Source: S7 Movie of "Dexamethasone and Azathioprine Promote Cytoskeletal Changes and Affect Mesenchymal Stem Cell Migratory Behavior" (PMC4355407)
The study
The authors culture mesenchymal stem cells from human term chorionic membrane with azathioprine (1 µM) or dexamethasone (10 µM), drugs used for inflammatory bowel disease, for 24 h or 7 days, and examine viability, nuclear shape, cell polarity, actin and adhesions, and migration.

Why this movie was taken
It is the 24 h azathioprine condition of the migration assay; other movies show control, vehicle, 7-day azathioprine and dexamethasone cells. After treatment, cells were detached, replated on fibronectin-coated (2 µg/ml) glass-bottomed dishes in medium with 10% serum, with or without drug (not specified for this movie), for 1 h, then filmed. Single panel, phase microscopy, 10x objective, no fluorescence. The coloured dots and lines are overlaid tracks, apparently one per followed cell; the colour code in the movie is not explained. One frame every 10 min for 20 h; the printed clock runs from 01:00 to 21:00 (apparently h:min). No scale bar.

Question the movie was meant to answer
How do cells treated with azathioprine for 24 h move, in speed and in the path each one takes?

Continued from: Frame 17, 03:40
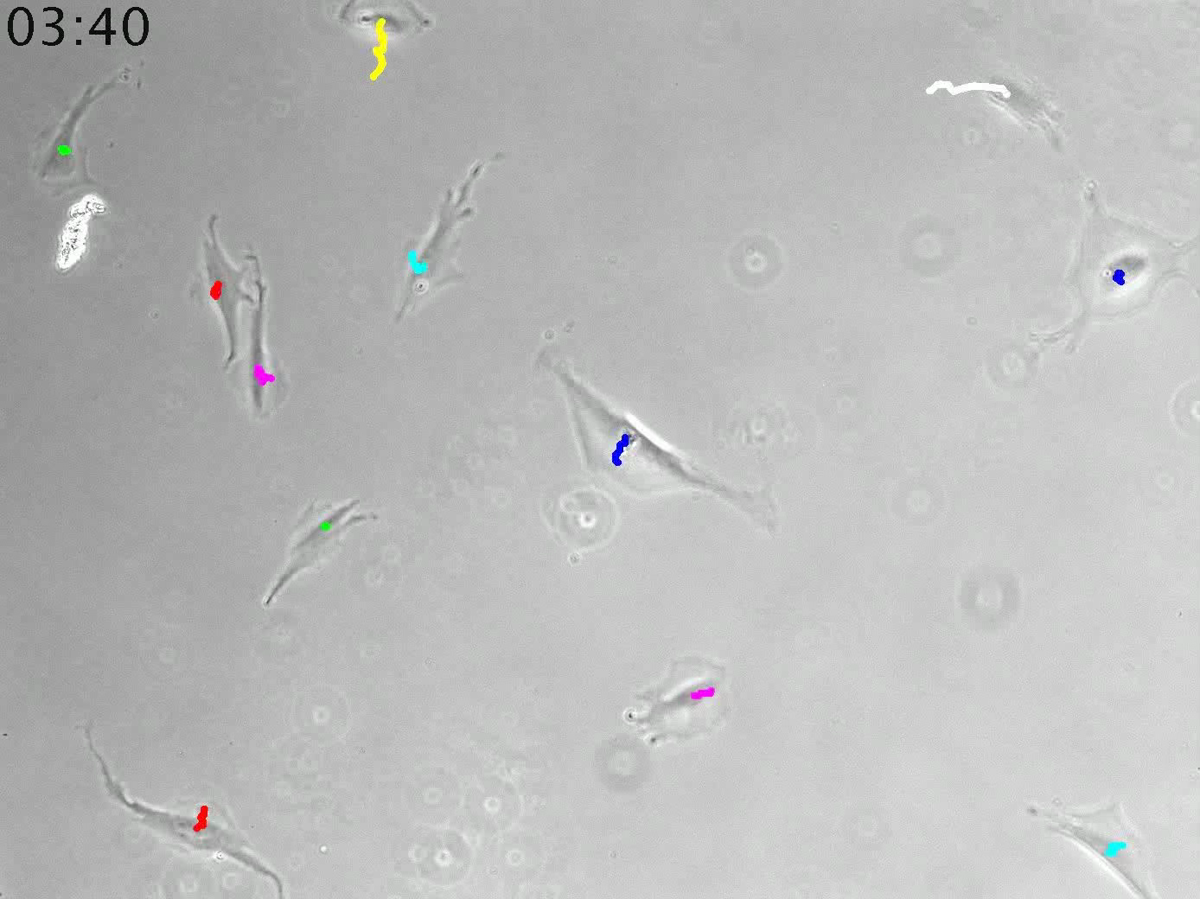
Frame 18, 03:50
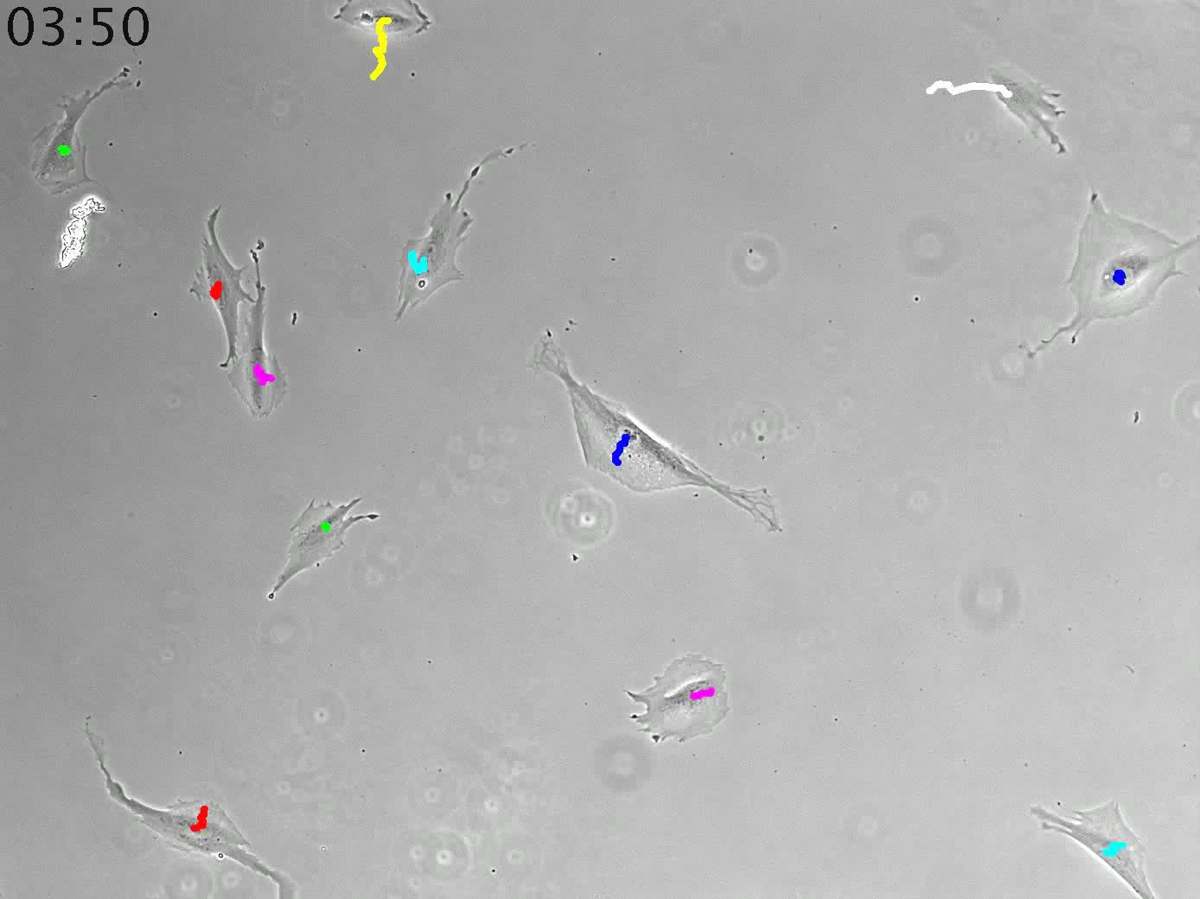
The cells' bodies stay essentially in place over these 10 min, with no clear gain in the tracks, so adhesion still outweighs net traction. Focus has moved closer to the glass, and the newly visible thin margins, such as the skirt around the lower cell of the close pair, cannot be counted as new growth.

The clearest change beyond that is in the cell above the centre, whose long arm reaches further as a thin, beaded process while its nuclear region stays put. Its tip is probably still assembling actin and finding fibronectin without pulling the body along. The small cell below the pair draws its tail in slightly more, continuing its rear release.

The central cell's far fan now resolves into fine ribs joined by thin membrane, probably actin bundles anchored at their tips. Its bright margin vanishes and particles on the glass reappear together, so focus better explains that brightness than the contracting edge I suggested.

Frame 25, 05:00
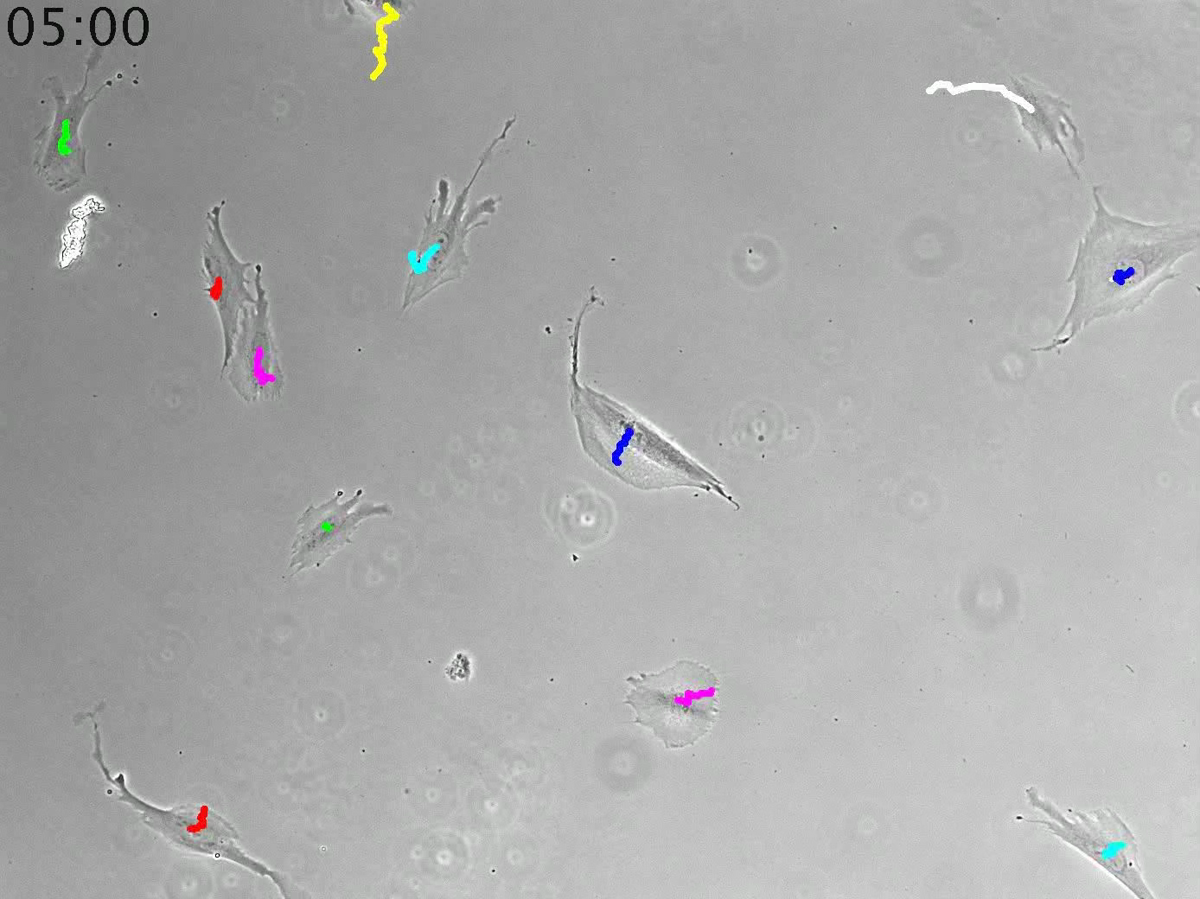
Several cells are now turning their winning protrusions into traction. In the cell above the centre, side arms on the long process come and go, but the nuclear region finally advances toward it. Adhesions there have probably matured enough to transmit actomyosin pull, so the arm I described as exploring is now moving the body. The upper-left cell also advances along its arm and grows a second one.

Release without travel is seen elsewhere. The central cell keeps its fan until about 04:10, then loses it within some 10 min as that end snaps back to a taper, probably through adhesion failure under tension. Its opposite pole thins and swings, yet the nucleus barely shifts. The small cell below the pair finishes withdrawing its tail while sprouting new front arms, also in place.

The upper-right cell curves until its leading process reaches the large cell's upper arm. In the close pair, the lower cell creeps along its neighbour without losing contact, so contact still permits movement.

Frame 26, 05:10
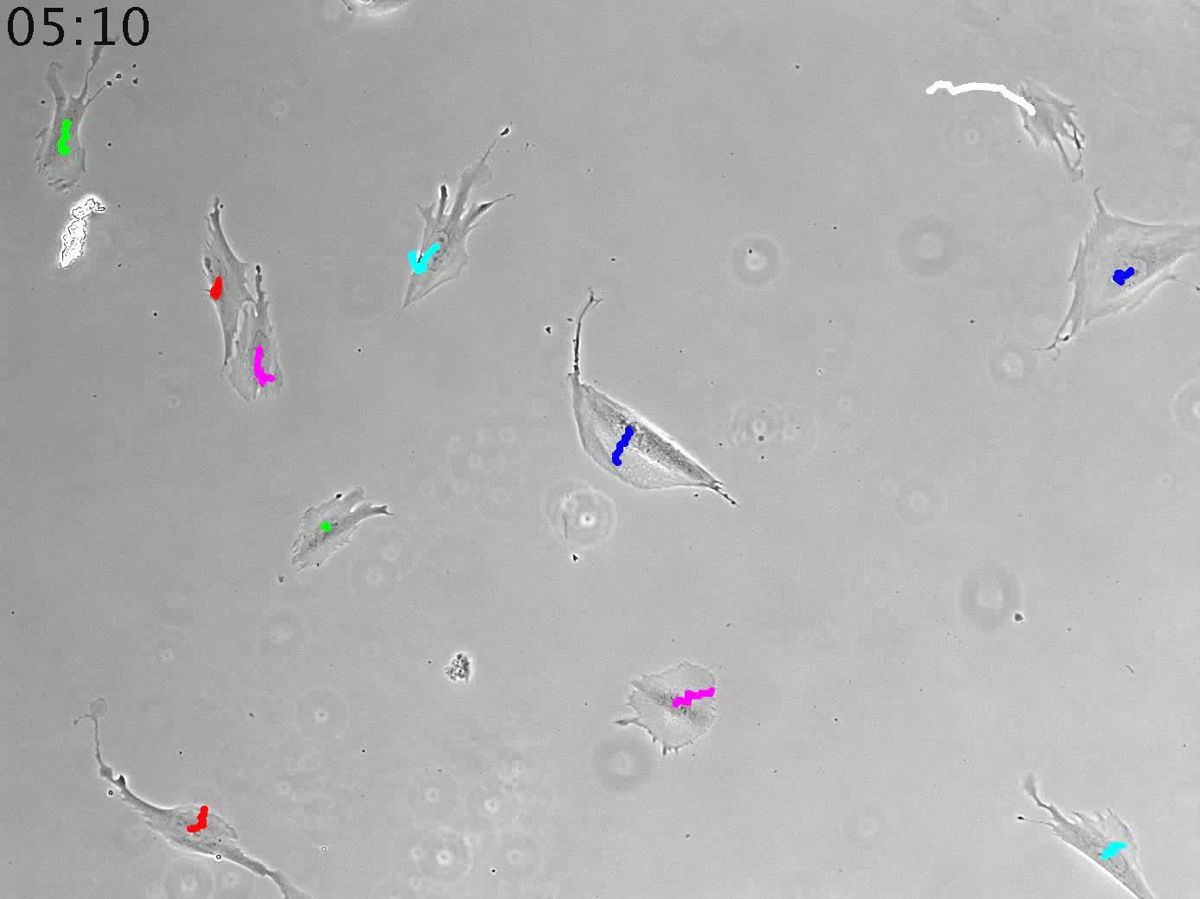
The cells are redistributing protrusion among competing arms, with little new travel over these 10 min. In the small cell below the close pair, two thin, bead-tipped arms give way to one broader sheet beside the longest arm, which sharpens. Actin assembly has probably filled the gap between neighbouring protrusions, but the nucleus stays put.

The cell above the centre shortens the tip of its long arm while a side arm draws out into a fine point. That arm is therefore not a steadily advancing front, even if it helped move the body earlier. The rounded cell low in the centre sends out a pointed process from its lower left margin, roughly on the side toward which its track has been heading.

The upper-right cell's tapered front becomes blunt and forked beside the large cell's arm. A narrow gap now appears between them, so the contact I reported is uncertain. The close pair stays joined. The top cell is largely outside the field and its track ends, so its motion can no longer be judged.

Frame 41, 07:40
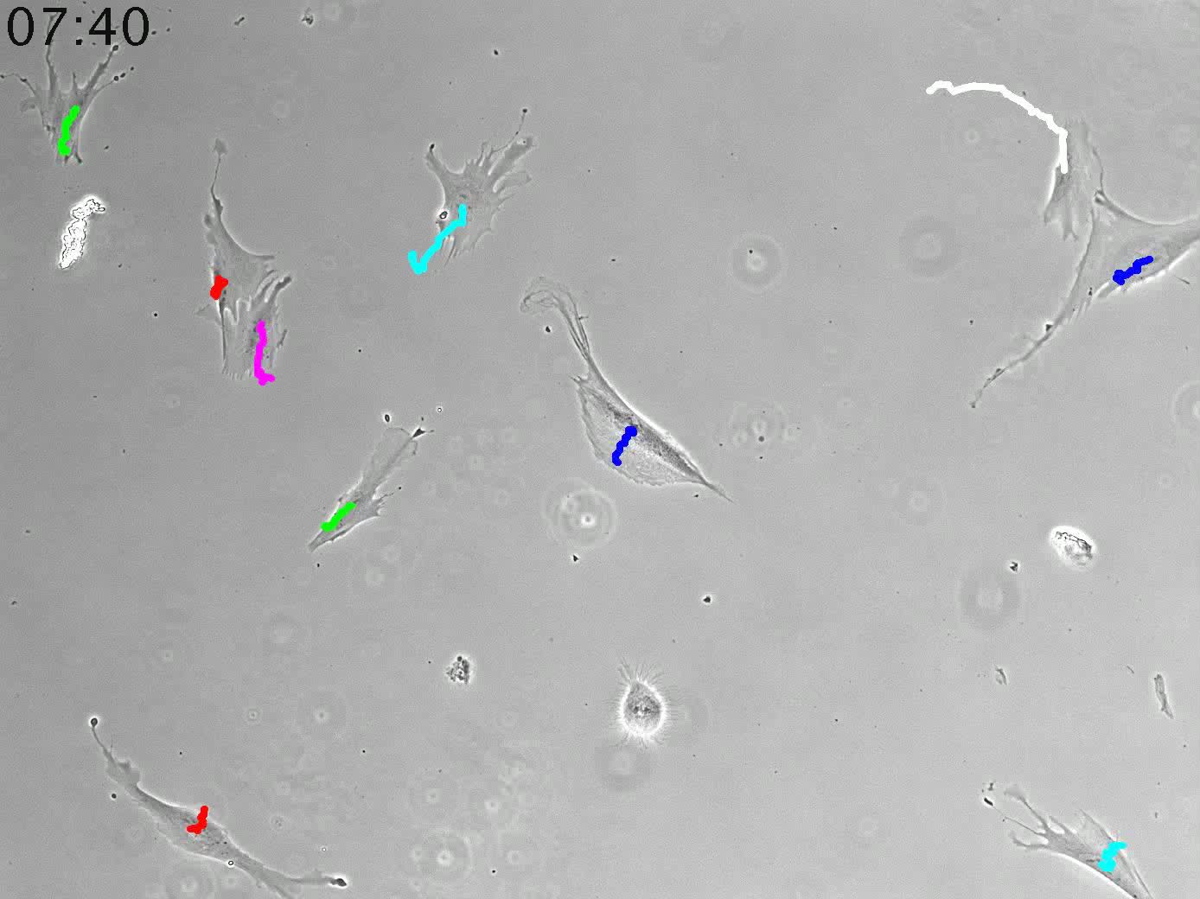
The low central cell abruptly abandons its spread shape. It stays flat until about 06:50, then draws in and by 07:40 is a compact, phase-bright body ringed by fine retraction fibres still tethered to fibronectin. Such rounding, with cortical tension rising as adhesions disassemble, probably precedes mitosis, but early death or detachment is possible until it divides, respreads or blebs. Its track has ended, perhaps for this reason. The pointed process I noted there had gone by 05:40 and never led.

Elsewhere, competition between arms is being settled. The small cell below the pair keeps a forked front for nearly two hours; then one branch dominates, the other is absorbed, and the nucleus finally follows. The cell above the centre also advances, then broadens its front into several arms. The central cell rebuilds its thin pole into a fan-tipped extension, yet stays anchored.

The upper-right cell turns and slides beside the large cell, whose nucleus shifts slightly away while its lower arm lengthens greatly; contact may be steering both.

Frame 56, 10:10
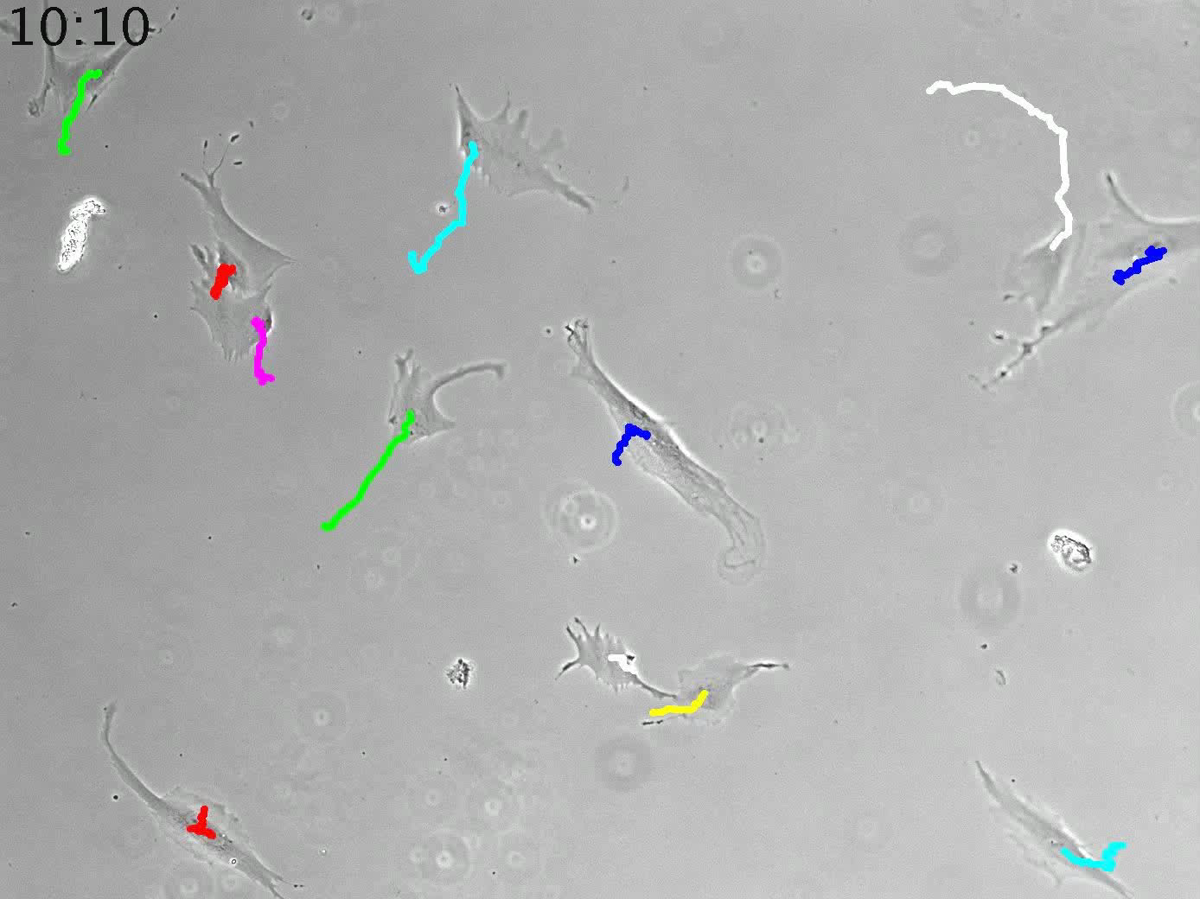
The rounded low cell was indeed in mitosis: it cleaves into two phase-bright bodies by 08:00, and both daughters are flat by 08:30, each with its own track. Retraction fibres still tethered to fibronectin probably guided this quick respreading. Death or detachment is ruled out, and at least this cell could complete division despite the purine antimetabolite. The daughters' bodies move apart, one faster, yet a thin process still joins or overlaps them; it could be a tail or a persisting midbody bridge.

The small cell below the pair now travels steadily and nearly straight, even though its leading arms are repeatedly replaced. Rear release thus sustains its direction while the front keeps searching.

The central cell reverses its bias: its upper fan collapses to a thin process by about 08:30, then a sheet grows from the opposite pole. Its side sheet is drawn in and its nucleus begins to shift that way. The lower-right cell merges its branched arms into one taper and advances along it.

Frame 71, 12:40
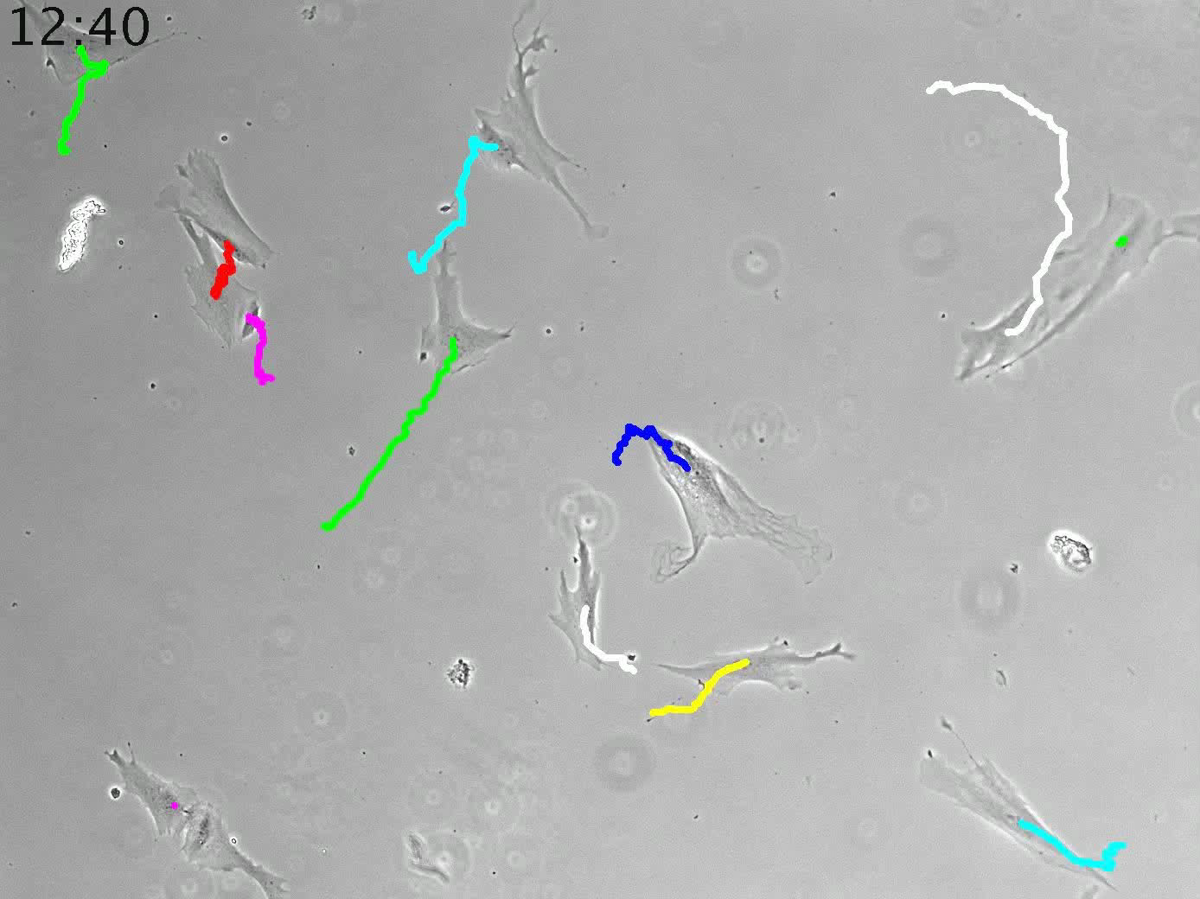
Two more cells leave migration to divide. The lower-left cell, stretched between two anchors since early on, is still flat at 11:50. By 12:20 it has become two phase-bright bodies on straight retraction fibres, and by 12:40 two daughters are respreading along the mother's axis. Its adhesive footprint probably guides them, as retraction fibres do in other cultured cells [PMC7614879]. The large right-hand cell rounds by about 11:00 with its long arm still tethered. At 11:20 a narrow waist separates its visible part from a second body at the field edge, then it flattens and carries a new track by 11:40. This is very probably another division, though the sister is mostly out of view. The upper-right cell slides along its arm throughout.

The central cell finally breaks its stalemate: its upper process is drawn in to a short taper by 10:40 and the nucleus then advances toward the opposite pole. There the narrow fan thins into ribs, is replaced by a broad sheet, and then splits into two competing fans.

The earlier daughters' connection is gone, so any bridge did not persist; they turn onto diverging paths. The small cell below the pair keeps its nearly straight course.

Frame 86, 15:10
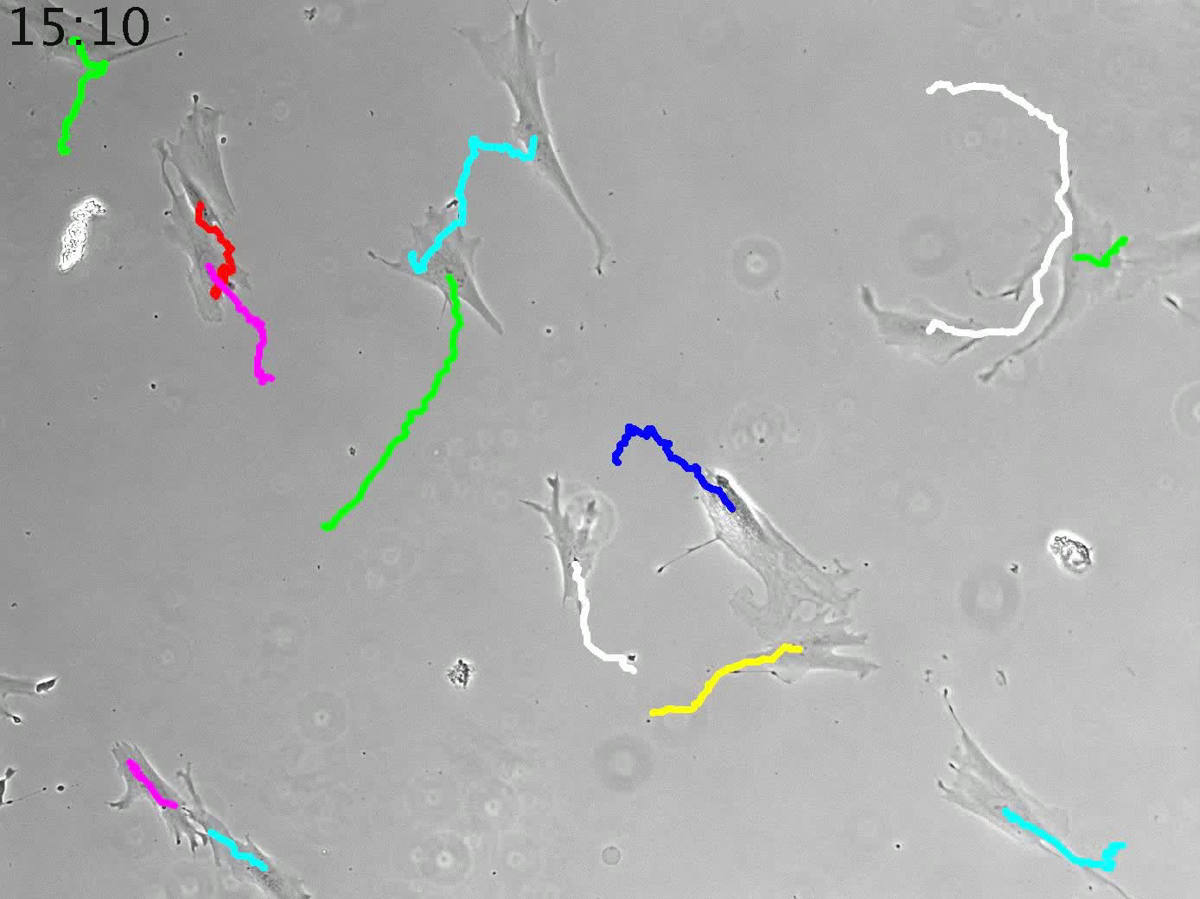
The central cell settles its two-fan competition by favouring neither fan. The side fan collapses by 13:30 into a thin, straight tether, and the other narrows to split ribs by 14:00. The margin between them then spreads into a broad lamella, while the nucleus keeps advancing. Actin assembly has probably consolidated into one front as the tethered side loses adhesion. That front reaches the initially faster daughter of the first division from about 14:00, and the two abut or overlap. Neither recoils, and the daughter keeps advancing at least as fast as before the meeting, so contact does not visibly slow it.

The small cell below the pair curves and slows, replacing its long arm with a broad, spiky front, so its straight course did not last. The upper-right cell sends a curved process off the end of its neighbour's arm and follows it, which supports steering by contact.

The lower-left daughters move apart along the mother's axis, whereas the close pair travels together in one direction. The lower-right cell nearly stalls, despite an extended process.

